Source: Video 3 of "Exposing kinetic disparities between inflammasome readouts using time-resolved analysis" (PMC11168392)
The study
The authors use THP-1-ASC-GFP cells, a human monocytic line differentiated with PMA into macrophage-like cells, prime them with LPS for 4 h, then add an NLRP3 inflammasome trigger (ATP, MSU or nigericin) and follow several readouts over time.

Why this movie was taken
It is the live-imaging record for 10 µM nigericin. ASC is fused to GFP, so the signal shows where ASC is; a compact bright spot (an ASC-speck) is used as a marker of inflammasome formation. Brightfield shows cell shape and position. Panel A appears to be brightfield overlaid with GFP (green), panel B the GFP channel alone in grey; this layout is inferred from the frames. 10× objective, one image every 30 min for 21 h, clock in h:min (00:00 to 21:00). The scale bar in B appears to read 100 µm. Many file frames are repeats.

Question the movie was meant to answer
After nigericin, do ASC-GFP specks form, when and in how many cells, and how do the GFP signal, cell shape and cell movement change, if at all?

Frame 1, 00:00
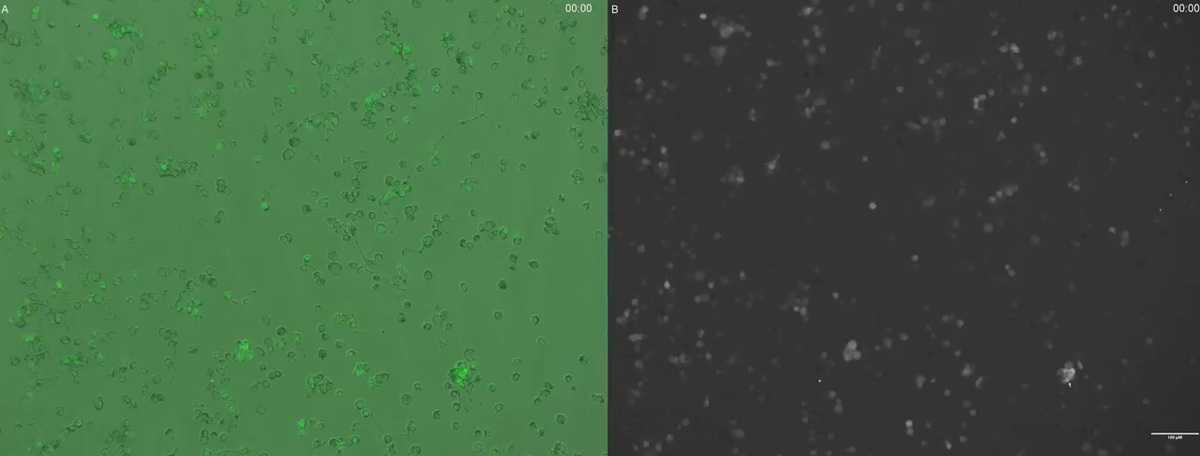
These are macrophage-like THP-1 cells, primed with LPS, which in macrophages generally acts through NF-κB to raise NLRP3 and pro-IL-1β. ASC, the adaptor linking NLRP3 to caspase-1, is normally spread through the cell. Nigericin, a K⁺/H⁺ ionophore, lets potassium leave the cell. From other work, that loss activates NLRP3 with NEK7, which nucleates ASC filaments that condense into usually one speck of about a micrometre per cell. The speck activates caspase-1, which matures IL-1β and cleaves gasdermin D, whose pores can lead to pyroptosis. The movie tests whether and when ASC makes this switch, and what happens to the cells.

At the clock's start, most of the population appears not to have assembled specks. ASC-GFP fills whole cell bodies as a dim, diffuse signal, and its level differs widely between cells, probably through uneven reporter expression; the brightest patches are clumps where cells overlap. A few pinpoint signals, including one beside a large clump, could be early specks or debris; at 10× I cannot tell. Most cells are rounded, singly or in small clusters, while a few extend thin processes, consistent with partial spreading after PMA. One frame cannot show movement or confirm viability.

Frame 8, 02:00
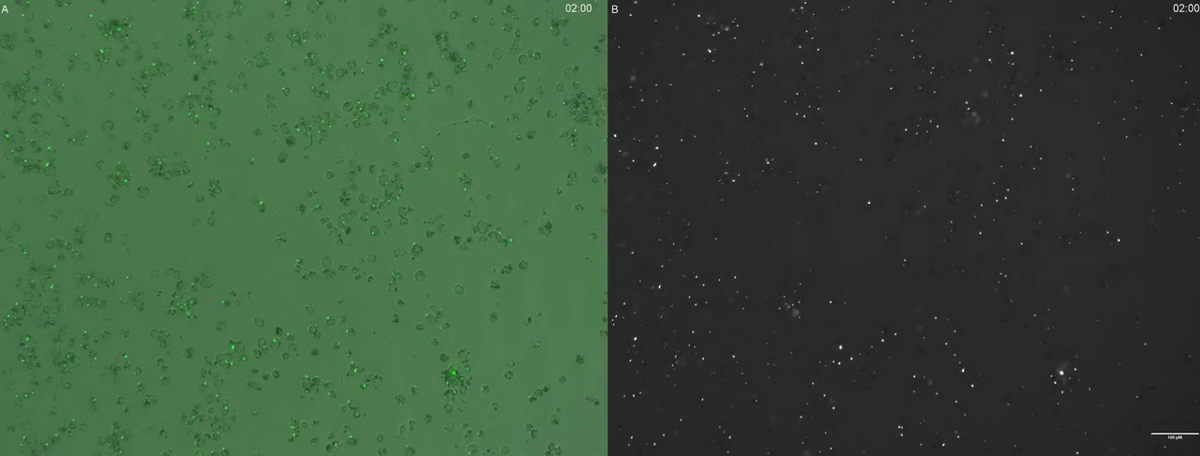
Within the first hour, ASC switches from a dispersed protein to condensed specks across much of the ASC-GFP-visible population. Many specks are present by 00:30, when other cells still glow diffusely, and by 01:00 most of that glow has gone. A tail of slower cells follows: about forty diffuse bodies or patches at 01:00 fall to about fifteen by 02:00, and one isolated bright cell, diffuse at 01:00, holds a single speck at 01:30. The early burst fits potassium loss reaching all cells together, with ASC polymerizing cooperatively once nucleated; the tail suggests cells reach that threshold at different times. Usually one speck replaces a cell's diffuse signal, so recruitment probably drains the soluble pool, although leakage of unassembled ASC-GFP could also dim it. Cells without visible GFP cannot be scored.

Many smooth, rounded outlines become granular and ragged by 01:00, and some thin processes shrink or disappear. This suggests pyroptotic injury, probably through gasdermin D, but nigericin's direct ionic toxicity could contribute, and no dye here reports membrane rupture. Some smooth, GFP-dim cells remain at 02:00. Most cells and specks then stay nearly in place.

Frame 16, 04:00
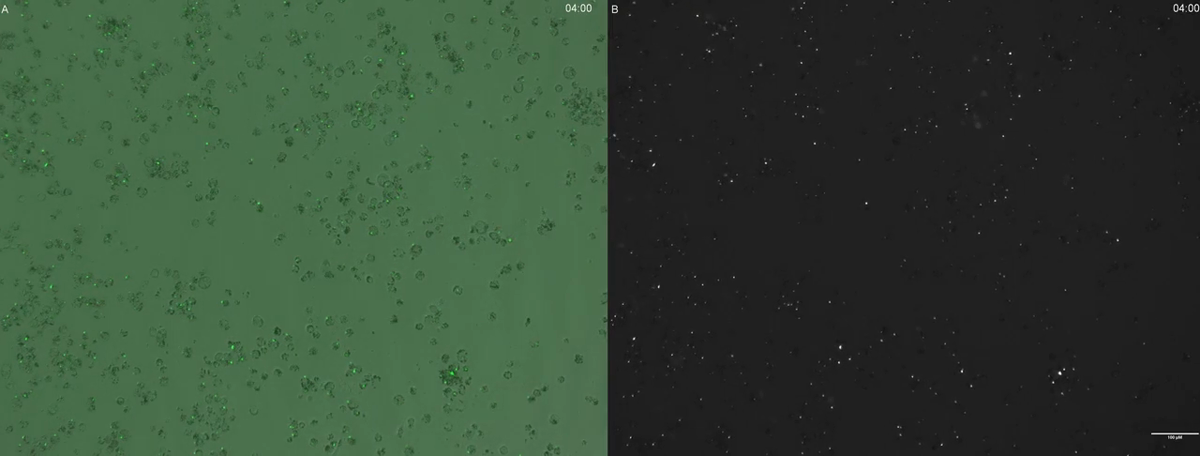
The ASC response has passed its main assembly phase, but a few late cells still complete it. A cell glowing brightly at 02:00 beside a cluster has lost that glow by 02:30, and a new bright speck sits at the edge of its shrunken, granular remnant. Another cell near the left side of the field stays diffuse to 03:00 and holds a speck by 03:30. Single cells therefore still make the whole switch within one half-hour image, long after their neighbours, probably because their potassium loss or NLRP3 level crossed threshold later. Several other cells remain diffuse at 04:00. No second population-wide wave appears.

Specks persist where they formed and dim gradually. Persistence fits a stable ASC polymer, which in other work can outlast the cell that made it (PMC9174887). The dimming need not mean disassembly: the background falls too, so bleaching, focus drift or falling medium fluorescence could contribute.

Most cell bodies remain granular and nearly immobile and are probably dead remnants, although viability is not measured. A minority of smooth, GFP-dim cells survives longer: one collapses into a granular remnant between 02:00 and 03:00, while others keep intact outlines.

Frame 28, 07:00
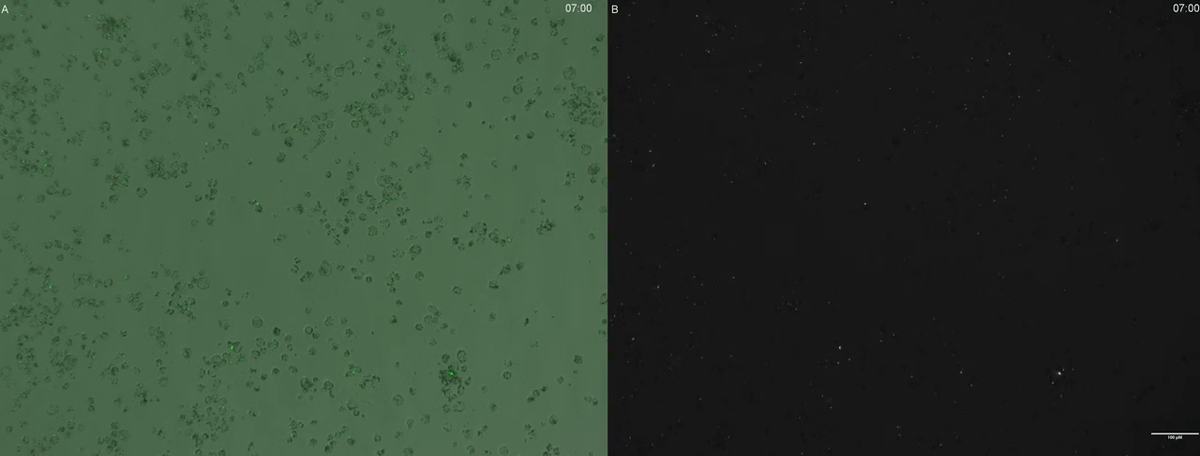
Most of the population is inactive, but a few surviving cells are still moving, feeding or dying. Above the middle of the field, a pale cell and a granular neighbour come together at 05:30, and by 07:00 only one larger cell remains, with dark material inside it. A second GFP-dim cell encloses a dark remnant between 05:00 and 07:00. This looks like engulfment of corpses by living macrophages, though overlap in depth cannot be excluded; neither remnant carries a visible speck.

Other holdouts fail. One rounded cell keeps bright diffuse ASC-GFP to 06:30 and is dark at 07:00, leaving a compact remnant and no new speck. Leakage through a ruptured membrane fits this better than recruitment, since condensing that much ASC should have made an obvious spot. An isolated smooth cell also collapses by 06:00.

No new wave of specks appears, and existing ones dim together in place. A shared cause such as cumulative bleaching is likely: specks lose about half their signal in two hours from 02:00 to 04:00, and in this study's companion movie with crystals they fade at a similar rate whether followed from 4 h or 10 h. Slow proteolysis could add to it. Counts this late would underestimate how many cells responded.

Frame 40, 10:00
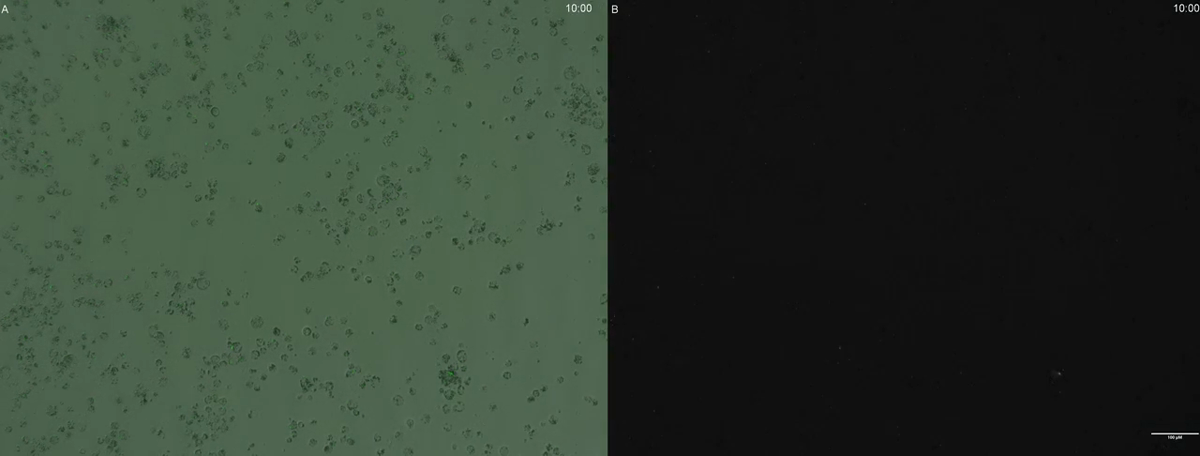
The original specks fade almost to the detection limit, while the few surviving cells follow different courses. About half the specks followed from 02:00 are still detectable at 08:00 and very few at 10:00; the brightest, notably in the large lower clump, last longest. Proportional dimming of a fixed set gives this order, so bleaching remains the favoured explanation, with slow proteolysis possible. The near-empty GFP field does not show that inflammasomes have disassembled.

Of the two cells that seemed to take in remnants, one collapses into a granular ring at 07:30 with no visible speck, though it had no visible ASC-GFP to report one. The other stays whole and grows wider, with a round, mottled body, and by about 10:00 it shows a very faint diffuse glow. That fits a living macrophage that spreads and makes new ASC-GFP, although autofluorescence from digested material could add to so weak a signal. A large cell in the lower-left cluster also keeps a weak diffuse glow and encloses dark bodies, consistent with phagocytosis.

Most other bodies stay fixed as granular or pale, round outlines, probably corpses. Pale outlines alone do not prove death, since at least one pale cell is enlarging.

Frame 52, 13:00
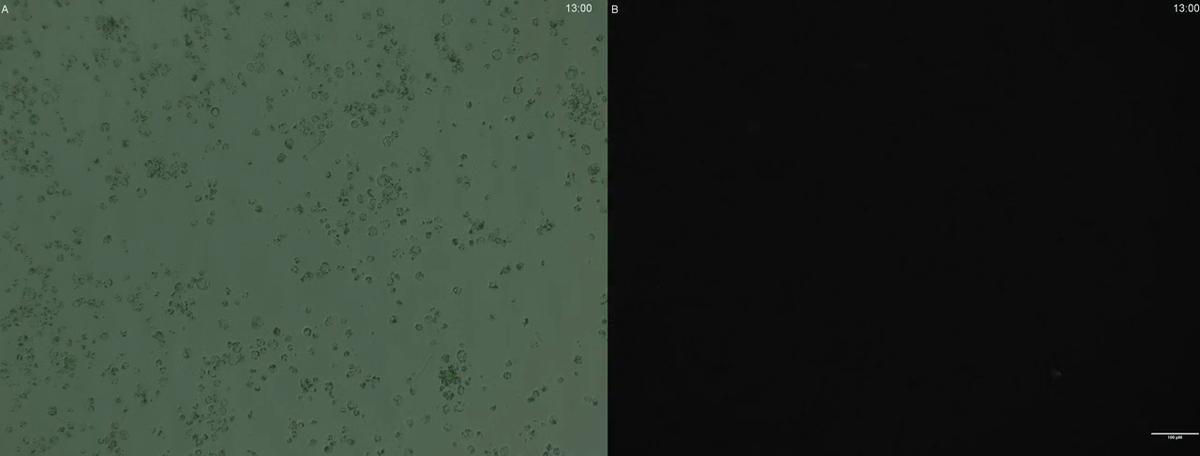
One surviving cell now rebuilds its ASC-GFP pool. The enlarged cell that appeared to take in a granular neighbour stays rounded and mottled, and its faint diffuse glow becomes clear by 13:00 while the background around it falls. A real rise against a fading field needs fresh reporter, so this cell is probably alive and synthesising protein; autofluorescence from its contents could contribute. No speck has formed in it.

Beside the large lower clump, another cell rounds up and fills with dark granules between 09:00 and 12:00. This could be a phagocyte packed with remnants or a cell close to death, and the frames do not separate these. The large cell in the lower-left cluster also changes its internal texture and keeps a weak diffuse signal.

The last isolated original specks drop from view. In the large clump a weak patch persists, looking more like a smudge than a point, so autofluorescence from piled-up remnants may contribute.

Most granular and pale bodies keep their shapes and places, with no repopulation of the gaps; PMA-differentiated THP-1 cells largely stop dividing, so little regrowth would be expected even from survivors.

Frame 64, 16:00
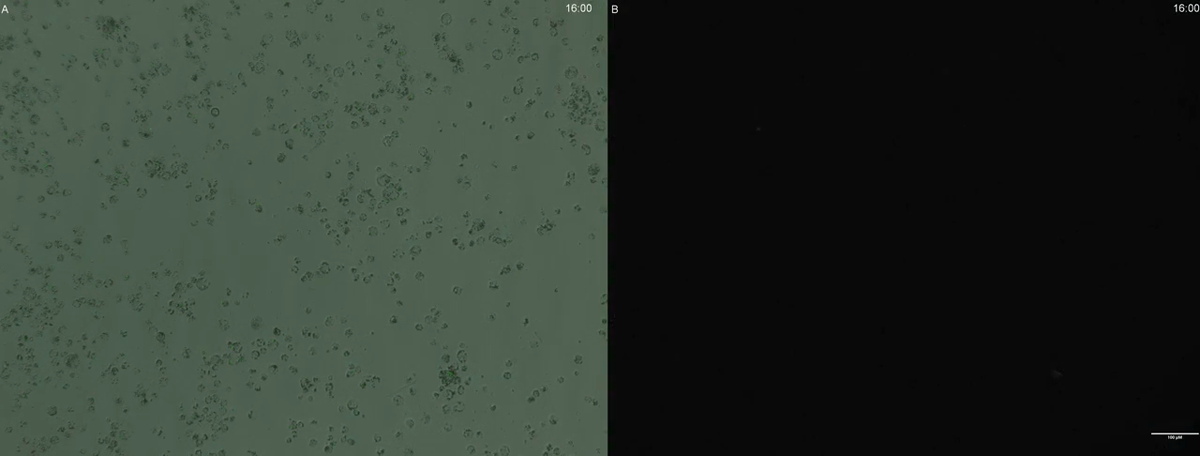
A single surviving cell assembles an inflammasome about fifteen hours in. The enlarged cell that had regained diffuse ASC-GFP brightens further to 14:30; at 15:00 the body-wide glow has been replaced by one sharp point about ten times as bright, and in the same half hour the cell's smooth, pale body collapses into a dark crescent. Loss of the soluble pool, speck formation and collapse together repeat, in one cell, what the population did in the first hour, so this is probably a true late speck followed by pyroptosis. The cell seemed to take in a neighbour's remnant at about 05:30. In other work, engulfed specks can nucleate a recipient's own ASC (PMC9174887), but that remnant showed no visible speck and nine hours passed, so lingering nigericin or another stress is as plausible.

Other cells fail in this interval too. The granule-packed cell beside the large lower clump clears into a ring at 13:30, and a small round cell breaks into granules at the same time; neither shows a new bright speck. The survivors therefore collapse one by one, unlike the synchronous early burst.

The speck weakens by 16:00 but stays with the remnant. Most other bodies do not change, and small loose particles drift among them.

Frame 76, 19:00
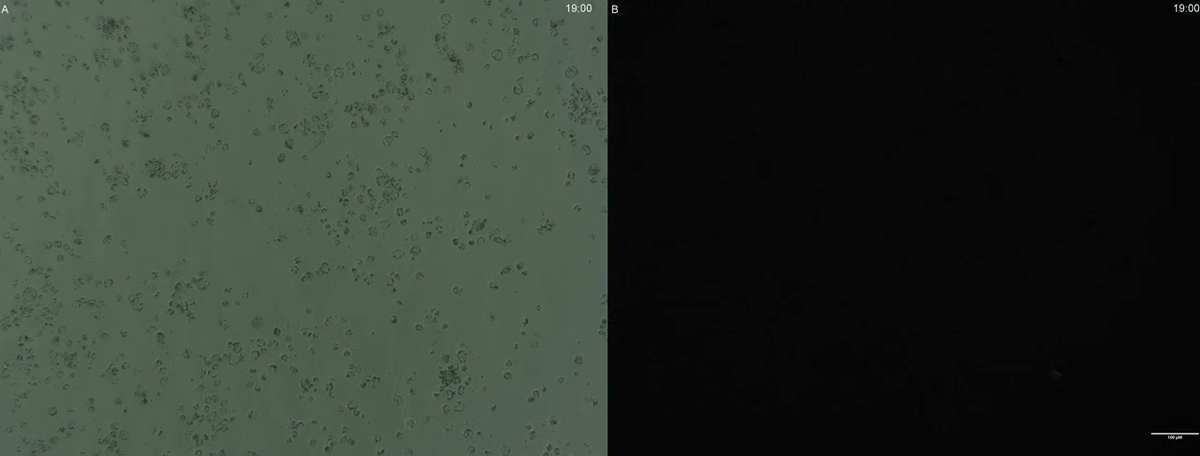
The late-responding cell is now a remnant: its pale outline and dark crescent keep their place, and the speck stays with them, fading but still visible at 18:00 and leaving only a trace at 19:00. It loses most of its brightness soon after forming and then dims slowly. A speck that remains with the corpse for hours fits a stable ASC polymer that bleaches, with a small focus shift or partial breakdown also possible; passing debris is unlikely. No other cell forms a speck or regains diffuse ASC-GFP, so that cell's assembly has not visibly spread to neighbours.

The smudge in the large lower clump outlasts it with little change. That fits autofluorescence from piled-up remnants, although residual ASC-GFP cannot be excluded.

Granular bodies keep their outlines, even within clumps. Several large, pale, round cells also persist, and some may still be intact cells, since the late responder looked like them before it collapsed. Small loose bodies appear, shift and vanish between half-hour images, sometimes together, which fits passive drift of detached remnants better than crawling by survivors. I see no further engulfment.

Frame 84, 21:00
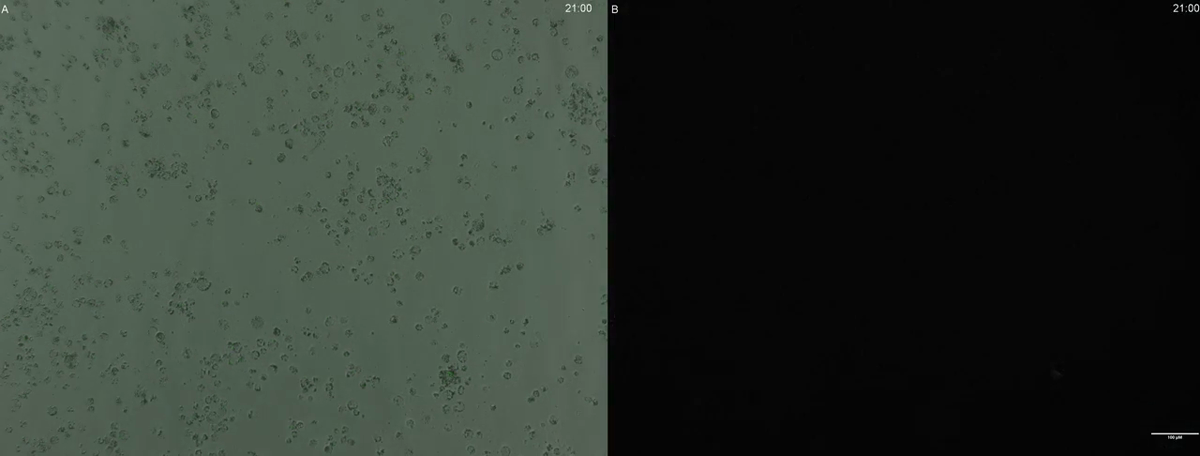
Even at the end, a cell-sized body can still change abruptly. A large, pale, round body beside a small cluster, stable since at least 10:00, shrinks between 19:00 and 19:30 to a small ring with a dark edge, then widens again by 21:00 with a coarser rim. A sudden collapse followed by swelling fits a cell that had kept its membrane until then and now loses volume control, though a passive ghost detaching in part is possible. It has no visible ASC-GFP, so whether an inflammasome formed is unknown. Elsewhere no speck or diffuse ASC-GFP appears, the faint smudge in the large lower clump remains, and small loose bodies drift.

Over the whole movie, ASC condenses in one early burst within about an hour, as many cells turn granular, followed by a thin tail: scattered late specks to about 03:30, survivors collapsing singly over many hours, and one clear late speck at 15:00. This fits a switch that is all-or-none in each cell but variable in timing, ending in probable pyroptosis. A membrane-integrity dye would be needed to show death, and gasdermin D-deficient cells to separate pyroptosis from direct nigericin toxicity.

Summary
LPS-primed, macrophage-like THP-1 cells hold ASC ready as a soluble adaptor. Nigericin lets potassium leave, which in other work activates NLRP3 and nucleates ASC into a speck that activates caspase-1. At 00:00 most ASC-GFP is diffuse, at levels that vary between cells. By 00:30 many cells have specks, and by 01:00 most of the diffuse signal is gone. Over the first hour many smooth cells also turn granular and some processes shrink, probably pyroptotic injury, though direct ionic toxicity could contribute. A tail follows: single cells still convert at 02:30 and 03:30, and a few stay diffuse beyond 04:00. Specks stay in place and fade, with very few visible at 10:00; bleaching probably contributes, so fading does not establish disassembly. A minority of cells survives for hours. Two appear to take in remnants between 05:00 and 07:00; one collapses at 07:30, while the other enlarges, regains diffuse ASC-GFP by 13:00, and at 15:00 forms one speck as its body collapses. Other survivors collapse singly, and one large pale body shrinks at 19:30 and swells again by 21:00.

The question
Yes: ASC-GFP specks form, many by 00:30 and most by 01:00, across much of the GFP-visible population; about 400 points are visible at 02:00. Late specks follow in scattered cells, with one clear case at 15:00. GFP otherwise fades nearly to nothing by 10:00 to 21:00. Most cells become granular early and then stay nearly still; a few survivors enlarge, appear to engulf remnants, or collapse later.

The movie answers timing and pattern clearly, within 30-min sampling, but the number of cells only partly: GFP-dim cells, overlap and 10× resolution prevent a reliable percentage. It shows neither membrane rupture nor cause of death, and has no untreated control here.

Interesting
1. One survivor appeared to engulf a remnant at about 05:30, rebuilt diffuse ASC-GFP, and made a speck and collapsed by 15:00. In other work, engulfed specks can seed a recipient's ASC (PMC9174887). Here the remnant had no visible speck, so lingering nigericin is an equal alternative. Confident of the late speck, low confidence in its cause. Test: add untreated reporter cells after nigericin washout, with and without blocking phagocytosis.

2. One rounded cell kept bright diffuse ASC-GFP to 06:30 and lost it by 07:00 with no new speck. It probably lysed without assembling one, perhaps through ionic injury. Moderate confidence, since a speck from that pool should be visible. Test: imaging every minute with a membrane-impermeant dye, with and without an NLRP3 inhibitor.

3. Most cells respond within an hour, yet a few collapse many hours later. Low NLRP3, ASC or priming could delay them, and many late ones are GFP-dim. Confident of the spread in timing, unsure of its cause. Test: measure NLRP3, ASC and potassium in single cells, and compare gasdermin D- and NINJ1-deficient cells.

